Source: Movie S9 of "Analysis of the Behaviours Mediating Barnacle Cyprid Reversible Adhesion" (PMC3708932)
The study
The authors use high-magnification light microscopy and high-speed photography to film live cypris larvae of the barnacle Semibalanus balanoides exploring surfaces, and ask how their temporary adhesion works. Cyprids walk on paired antennules; the third segment of each bears an adhesive (antennular) disc covered with cuticular villi, with sensory setae on the third and fourth segments.

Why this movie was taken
It gives another view of a type of disc-surface contact shown in a companion movie. One cyprid per chamber in filtered seawater, on clean, unmodified polystyrene; no stain or fluorescent marker. Inverted microscope, 60x objective, high-speed camera, recorded at 500 frames per second. Single greyscale panel with a circular field; no labels, clock or scale bar. The real duration of this clip is not stated, nor whether every recorded frame is kept. Cyprids were filmed through the chamber base (seen from below) or on the walls (side profile); which applies here is not stated.

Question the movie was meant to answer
How do the antennule and its disc move relative to the surface during the clip, and what does this indicate about whether the disc is adhering?

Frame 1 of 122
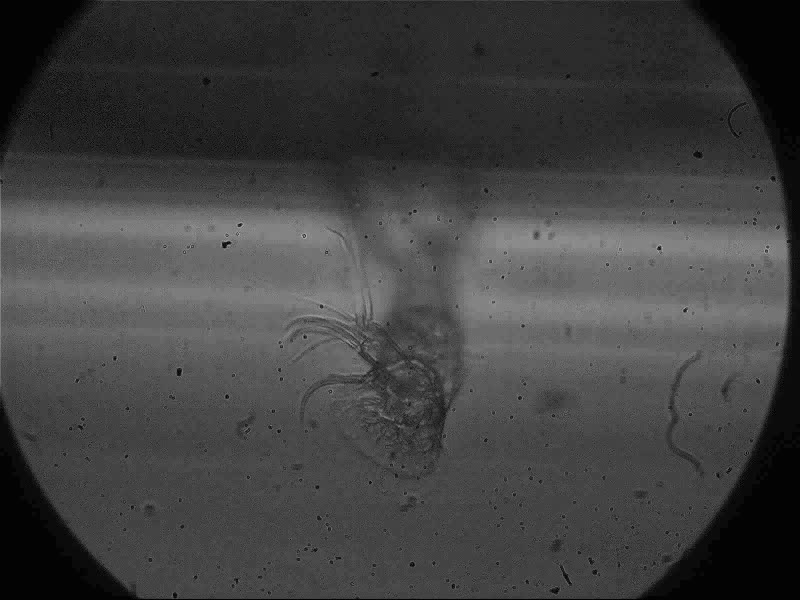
A barnacle cyprid is holding out one antennule, the limb it walks on and tests surfaces with before settling for good. The blurred shaft leading back toward the body is probably the second segment. In focus at its tip is the small third segment, which carries the adhesive disc, a pad of cuticular villi bordered by a thin skirt that appears here as the pale rounded margin. The fan of curved setae to one side probably belongs to the fourth segment, a mainly chemosensory and tactile side branch, with the longer setae reaching back along the limb.

From other work, antennulary glands release a proteinaceous secretion that cyprids leave behind as footprints (PMC5361150). Villi and secretion together probably hold the disc firmly enough for walking, yet let it be freed quickly, perhaps by peeling. Only two muscles have been described in the disc itself (PMC5361150), so large movements are probably imposed by the limb above it.

The disc and setae share a focal plane while the shaft blurs away. That can happen in a view through the polystyrene or in profile against a wall, so the viewpoint stays open. Nearness is not adhesion, either. An anchored disc should stay put while the limb pivots or strains around it; a disc that slides or swings freely is touching without gripping.

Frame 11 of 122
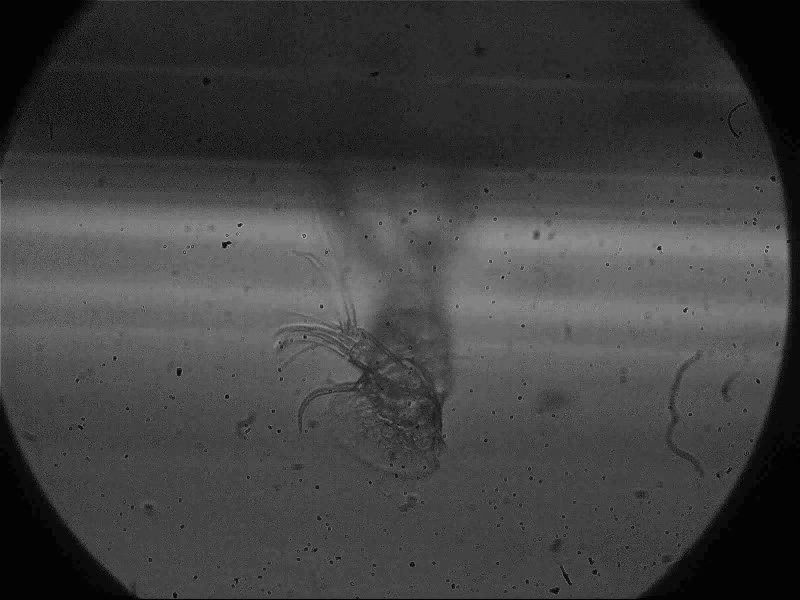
The cyprid has begun to shift its limb sideways over a disc whose far edge stays put. For most of the interval the antennule barely moves. Then, in the last few frames, the shaft and the base of the setal fan swing together toward the setal side by a little under a tenth of the disc's width, while the disc's distal margin holds its place. The lowest curved seta does not: its tip dips toward the far margin by a similar amount, as expected if the segments turn together. The third segment therefore appears to pivot about its distal end. The long backward-pointing setae also lose focus, so they have probably tilted out of the focal plane as the segment rolled.

Muscles in the proximal segments, or a shift of the body, probably drive this, with the disc following passively at its joint. A stationary margin under a moving limb is what an attached pad would show, and it gives early support for grip. But the swing is small, so flexible joints or light friction could also absorb it without adhesive holding.

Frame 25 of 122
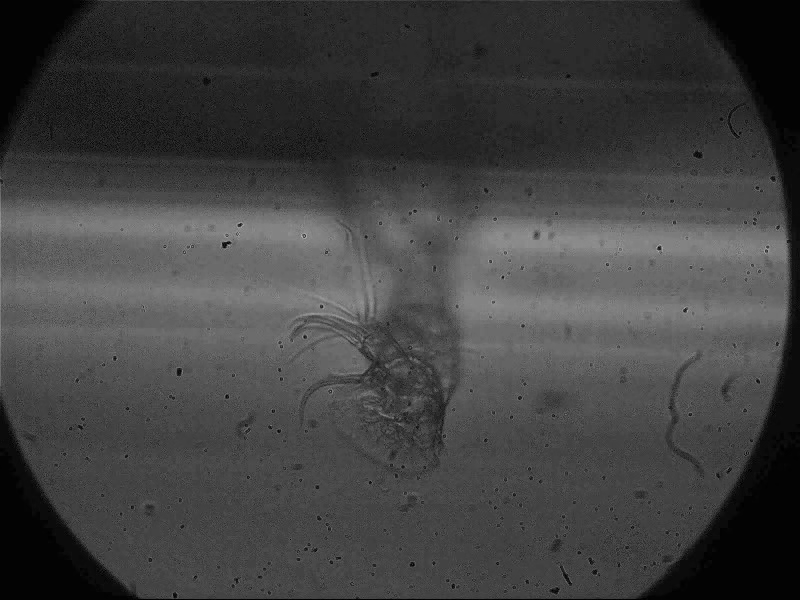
The cyprid now swings its limb back the other way, away from the setal side, while the far edge of the disc stays nearly put. The shaft and the base of the setal fan drift steadily across and the tip of the lowest curved seta rises back to where it began, but the disc's distal margin draws in by only about 2–3% of the disc's length. The movement is gradual, without a jerk or snap. The long backward-pointing setae sharpen and swing closer to the shaft, shifting more at their tips than at their bases, so the segment bearing them has probably rolled back as well as shifted.

A disc margin that stays almost fixed through swings in opposite directions is harder to explain by chance, and modestly strengthens the case for distal anchorage, with the third segment turning above it under proximal muscles or body sway. It still does not prove adhesive grip: a compliant joint and friction could absorb a swing this small, and the disc is not visibly stretched or peeled.

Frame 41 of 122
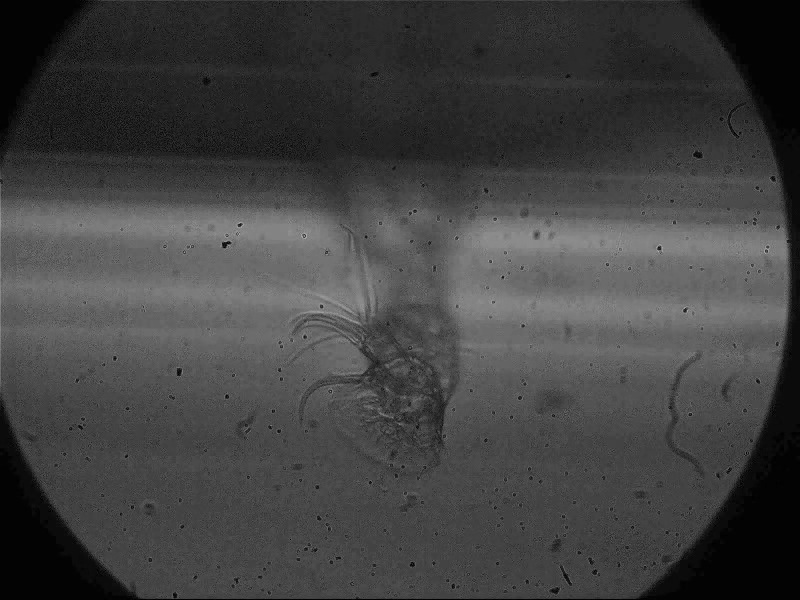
The cyprid is now in a near-hold: the reverse swing has almost stopped, and the disc keeps its place. The distal margin, the villus-bearing face and the curved setae stay put, while the blurred shaft creeps slightly toward the setal side. The long backward-pointing setae tilt a little more toward the shaft, and a fine seta in the fan comes into clearer view, so the setal base has probably rolled by a small amount.

A suspended particle beside the shaft drifts steadily through the water meanwhile, and the disc does not drift with it. That fits a disc braced on the surface, but a limb held still by its own muscles would look the same.

With so little load reaching the disc, this interval is a weak test of adhesion. The disc shows no stretch, peel or slip, so distal anchorage remains plausible, not demonstrated. The cyprid may be pausing to sense the surface, though nothing here shows that directly.

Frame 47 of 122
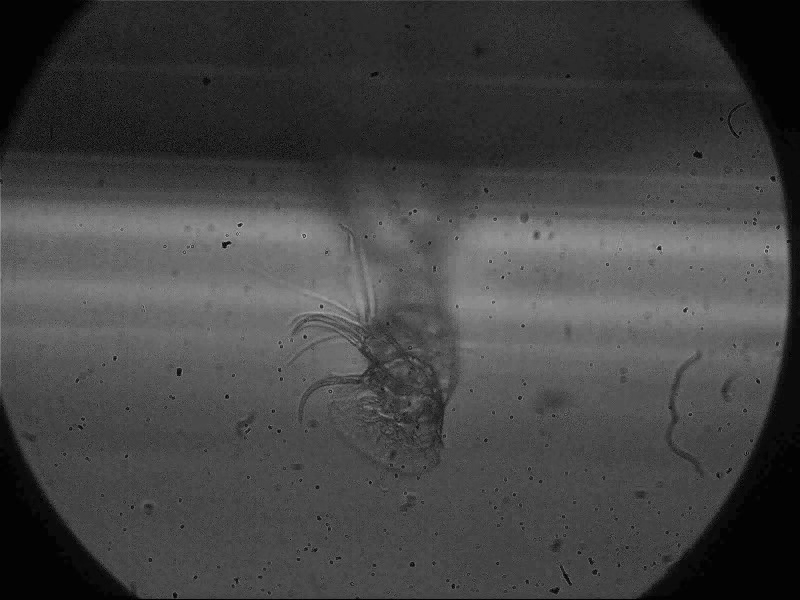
The cyprid is essentially holding its antennule still. The distal disc margin, the curved setae and the base of the setal fan keep their places, and the blurred shaft creeps toward the setal side by so little that it barely exceeds the flicker between frames. The disc's rim and villous face look a little crisper at the end, but nothing shifts with them, so this is more likely a slight change in focus or image quality than the pad spreading or pressing down.

If every recorded frame was kept, this interval lasts only about 12 milliseconds, so the stillness need not be a behavioural pause; it may just be a moment within a slower movement. With the limb barely moving, little changing load reaches the disc, so its fixed position cannot separate adhesive grip from light resting contact or a limb held by its own muscles. The case for distal anchorage still rests on the earlier opposing swings.

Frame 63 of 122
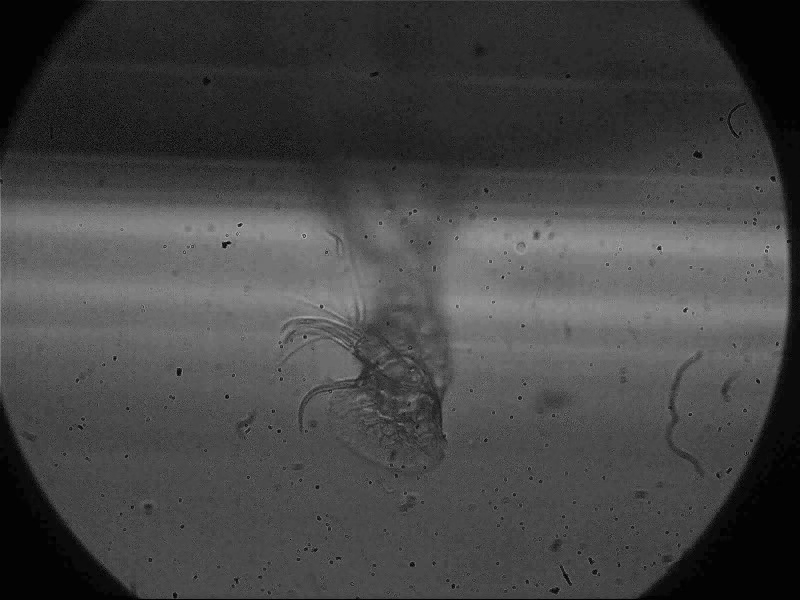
The cyprid holds its antennule almost still for most of this interval, then swings it toward the setal side again in the last few frames, as in its first swing. The shaft and setal fan base shift together and dip slightly toward the disc, and the long backward-pointing setae lose focus, so the segment has probably tilted or rolled. Proximal muscles or body movement probably drive this. A nearby suspended particle, which had been drifting along the limb, edges the same way once the swing starts, though less than half as far. The limb may be stirring the water, or both may share a small flow.

The disc is not carried along bodily. Its far margin stays nearly in place, though the corner opposite the setae shifts slightly the other way, which places the pivot within the disc area rather than strictly at its distal end, as I first suggested. The villous face looks clearer, probably from the tilt. Repeated pivoting supports local anchorage, but a loosely resting disc could also rotate this way, and no stretch or peeling shows adhesive load.

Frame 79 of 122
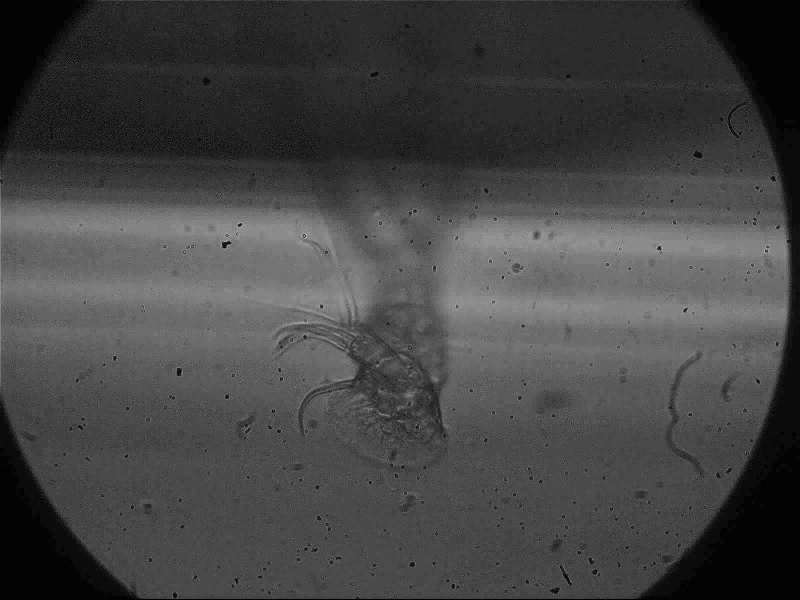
The cyprid swings its limb fully toward the setal side, rebounds, swings out again and starts back, all over a disc that stays close to its site. The shaft and setal fan base peak near frame 69, spring back by about two fifths of their displacement by frame 73, and reach a second, slightly smaller peak near frame 77; the long backward-pointing setae follow, moving far more at their tips than their bases. Two peaks about 16 milliseconds apart, if every frame was kept, look like a limb oscillating on springy joints after a fast stroke, though two muscle-driven strokes are possible.

The disc is reoriented but not carried off: the corner opposite the setae nearly holds position, while the far margin draws back by about 4% of the disc's length and the villous face changes from net-like to more streaked. That probably reflects tilt, though altered contact is possible. The disc allows rotation without wholesale sliding, which fits a loose or partial contact as well as adhesion.

The nearby particle moves with the first outward swing but does not follow the rebound, so the oscillation belongs to the limb and not to the water.

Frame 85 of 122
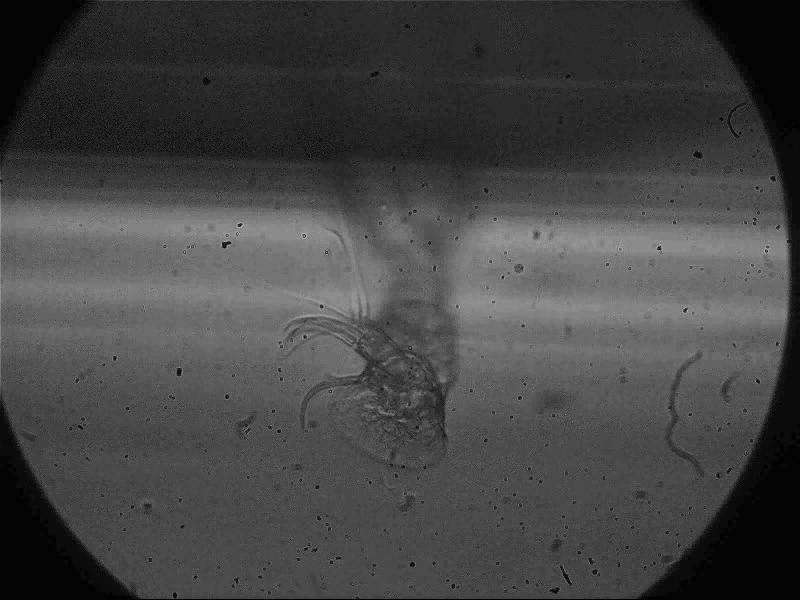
The cyprid reverses its stroke, carrying the limb back away from the setal side while the disc keeps its footprint. The return starts gently, then becomes clearer from about frame 82: the blurred shaft and setal fan base shift across, and the long backward-pointing setae close toward the shaft, moving far more at their tips than at their bases, so their segment has probably rolled back too.

The disc's distal margin and the corner opposite the setae barely move, and the villous face regains its net-like look. Because that texture follows limb angle in both directions, tilt now looks likelier than a lasting change in contact. The nearby particle moves only slightly in the same direction, so bulk flow alone is a poor explanation; proximal muscles or body movement probably drive the swing.

A disc that rotates and returns without sliding is consistent with a local anchor, but a compliant, lightly resting pad could do the same. No peel or stretch demonstrates strong adhesion.

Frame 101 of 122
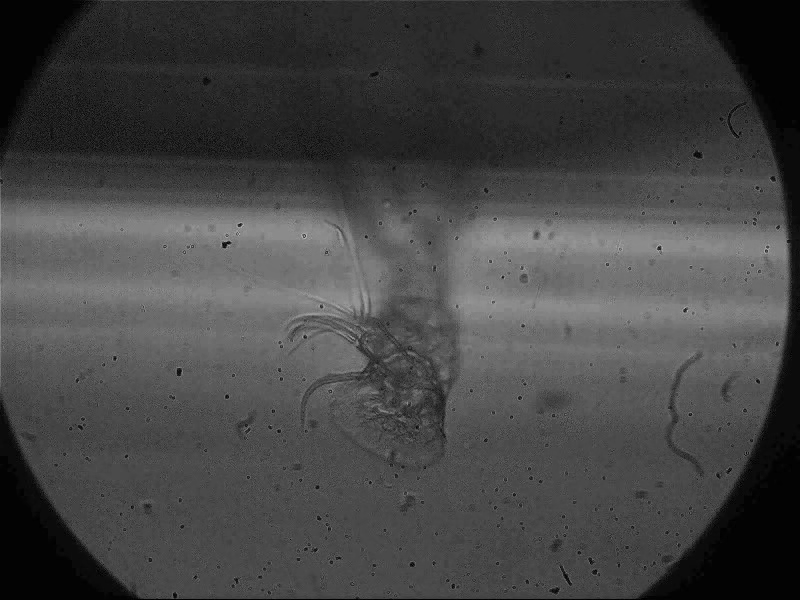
The cyprid's return stroke ends with a brief wobble, after which the limb settles over a disc that keeps close to its footprint. The long backward-pointing setae flare away from the shaft around frame 88, then close back by about frame 93 and hold. Their bases and the setal fan base make a smaller excursion and the joint barely moves, so this is mainly bending or a small roll of the bearing segment, probably elastic recoil as the stroke stops, though an active fourth-segment flick is possible. The tip of the lowest curved seta dips and returns with the wobble, so the roll reaches the setae beside the disc too.

The disc's distal margin nearly stays put. The villous face looks denser, and the joint region above it gains detail without moving much sideways, which suggests a slight tilt or a change in depth rather than spreading or peeling.

The nearby particle hardly moves during the wobble, then drifts as the limb settles, so shared water motion does not explain it. The disc withstands another small disturbance without slipping, but the load is too slight to separate adhesion from resting contact.

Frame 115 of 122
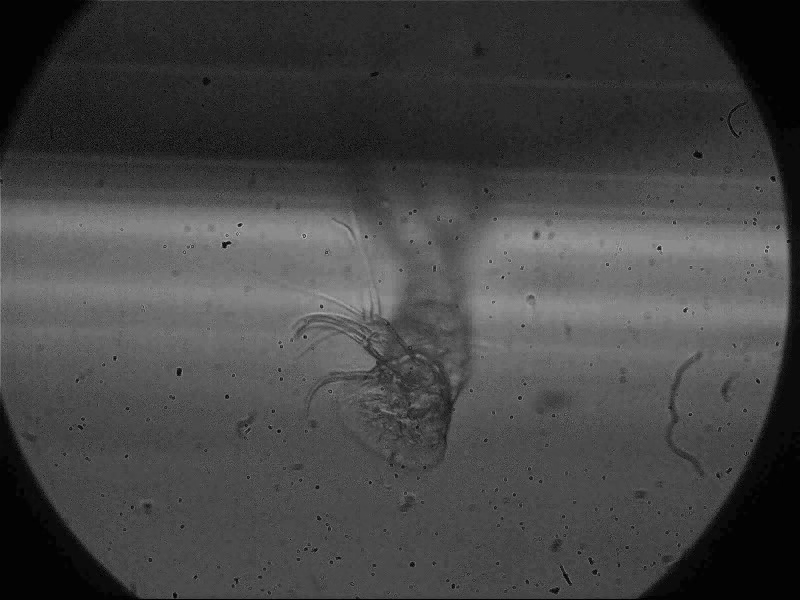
The cyprid rests until about frame 110, then swings its antennule away from the setal side, and this time part of the disc follows. The shaft and setal fan base shift together by about a tenth of the disc's width, mostly after frame 113 and faster with each frame. The long setae's tips move less than their bases and lose focus, so they are probably trailing in the water or tilting as the segment rolls. The nearby particle stops drifting along the limb as the swing gathers speed and moves sideways only about a quarter as far, which again favours muscle or body movement over flow.

The distal corner opposite the setae stays almost fixed, while the disc's setal-side margin draws in and fades and the lowest curved seta shifts, its tip blurring. The third segment is probably tilting about a small distal area. The setal-side edge may be lifting, or it may simply be sliding or leaving focus. Either way, contact looks local and permissive rather than a firmly held whole pad, and adhesion remains unproven.

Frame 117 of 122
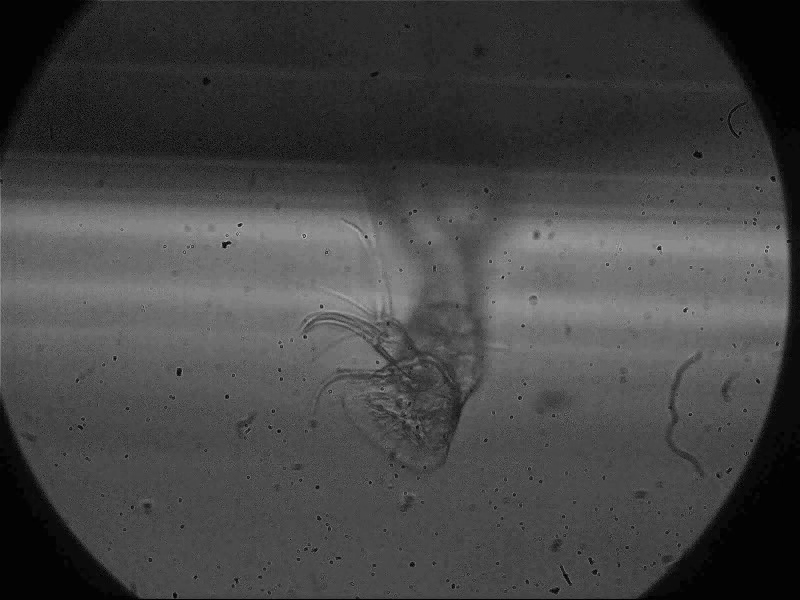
The cyprid carries its limb still further from the setal side, and the disc responds by turning about its distal end, which itself begins to creep. The shaft and setal fan base speed up over both frame steps and take the disc's proximal end and joint with them, by about a tenth of the disc's width in all. The distal margin and the corner opposite the setae follow only about a third as far, so the edge between joint and corner leans over. The long setae shift less at their tips than at their bases, so water drag or roll is probably making them lag, and the nearby particle moves far less than the limb, favouring muscle or body movement.

The disc's setal-side margin is clearer again but has moved further in, more than the corner has. Contact on that side, if there was any, is therefore sliding or already lost, while the distal rim still resists. The distance from joint to distal corner does not visibly grow, so the segment is turning rather than stretching. This is the strongest pull on the contact so far and fits a holding rim, but flexible cuticle resting with friction could still look the same.

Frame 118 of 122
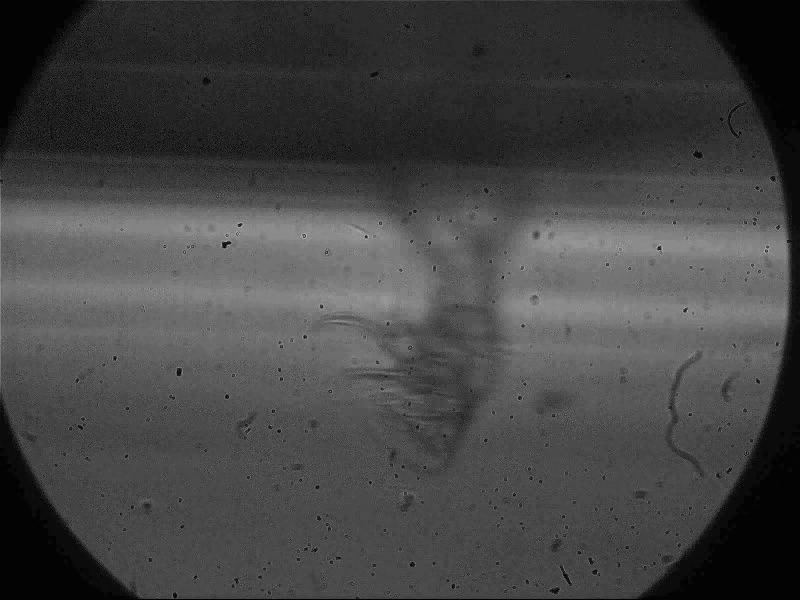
The cyprid's disc is losing its hold from the setal side toward the distal rim: the limb lurches away from the setal side more than twice as far as in the previous step, and most of the disc goes with it. The villous face and setal bases are smeared into streaks along the direction of travel, and the setal-side margin has left its place. The distal rim is still resolved near its old site, having shifted only about half as far as the joint. A suspended particle nearby barely moves, so the limb is not being swept off by a surge of water.

If every frame was kept, this took about 2 milliseconds. A limb that outruns its own tip after several frames of growing pull suggests that the distal rim is the last part restrained, either by adhesion or by friction, with recoil of strained cuticle and joints perhaps adding to the muscle pull. A faster muscle stroke with a trailing, flexible tip could look similar. The order, setal side first and distal rim last, would fit peeling, but no gap or tether is resolved, and how strongly the rim was held cannot be judged from motion alone.

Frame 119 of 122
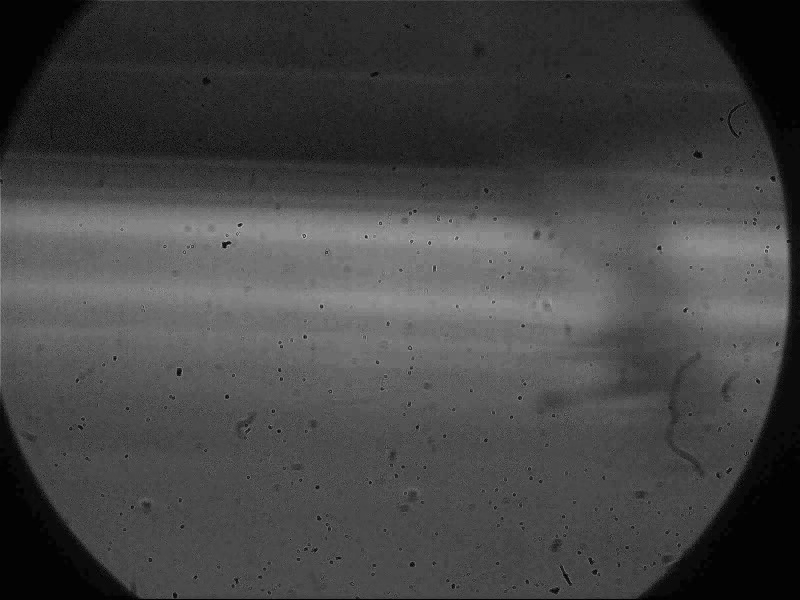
The cyprid's antennule is now completely free of its contact site: within one frame step the whole tip leaves the place where its distal end had lagged, and the limb is swept away from the setal side by more than a disc's width, roughly ten times the previous step. The limb is smeared beyond recognition of disc or setae and has perhaps also left the focal plane, so any lift cannot be judged.

The nearby suspended particle shifts only slightly in the same direction, probably dragged by the passing limb, so a surge of water is unlikely to have carried it off. Proximal muscles or a body movement probably drive the stroke, but this burst of speed just as the rim lets go is also what stored strain would give.

The dark streak beside the limb should not be read as an adhesive tether, because it overlaps a fixed blemish in the image and runs along the direction of motion smear. The rim had lagged until the frame before, which fits a local hold that finally yields. A trained detachment by peeling could be too quick to see, and unstained adhesive residue would probably be invisible.

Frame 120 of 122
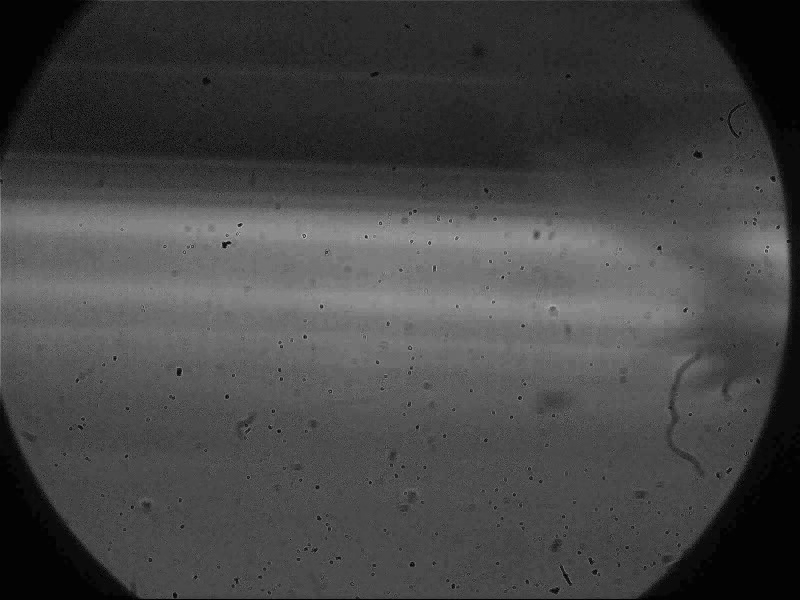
The cyprid keeps swinging its freed antennule away from the old contact site, and nothing visibly holds it back. The limb reaches the edge of the field but travels only about half as far in this step as in the one before. Speed that is highest just at release and then drops sharply fits recoil or a sudden loss of restraint followed by water drag. The movement that remains probably reflects continued drive from proximal muscles or the body, though momentum could contribute.

The dark streak beside the limb has vanished, while the fixed blemish it overlapped remains, which supports reading it as motion smear rather than stretched adhesive. One suspended particle shifts slightly after the limb, consistent with local drag.

With disc and setae unresolved, this step shows an unhindered departure, not how the contact broke.

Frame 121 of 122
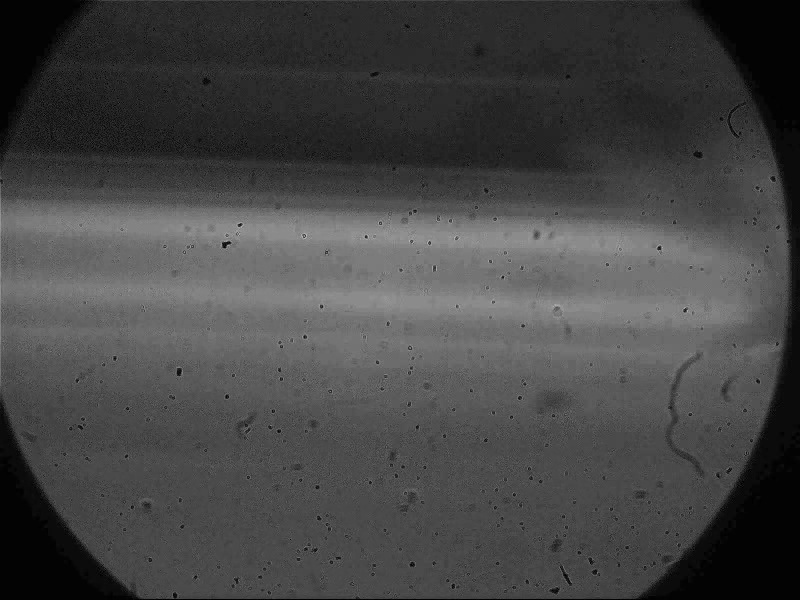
The cyprid has now carried its antennule almost out of view, still moving away from the old contact site but more slowly than at release. The shaft near the body advances a little less than in the previous step and well under half of its first leap. Only a faint shadow of the tip remains at the field's edge, so whether the limb is also lifting can no longer be judged. The continued travel fits a withdrawal or stepping stroke driven by proximal muscles or body movement, while the early burst and decay leave room for recoil at the moment of release.

A suspended particle shifts slightly after the limb, probably stirred by the wake, and lags far behind it, so flow is not carrying the limb.

No strand spans the gap, and no disc-shaped mark is resolved at the old site, though a thin unstained deposit could be invisible. Taken together, pivoting about the distal rim, a rim that lags under the pull, and then an apparently untethered release suggest a partial, local contact that resisted briefly, with adhesive grip likely but not proven.

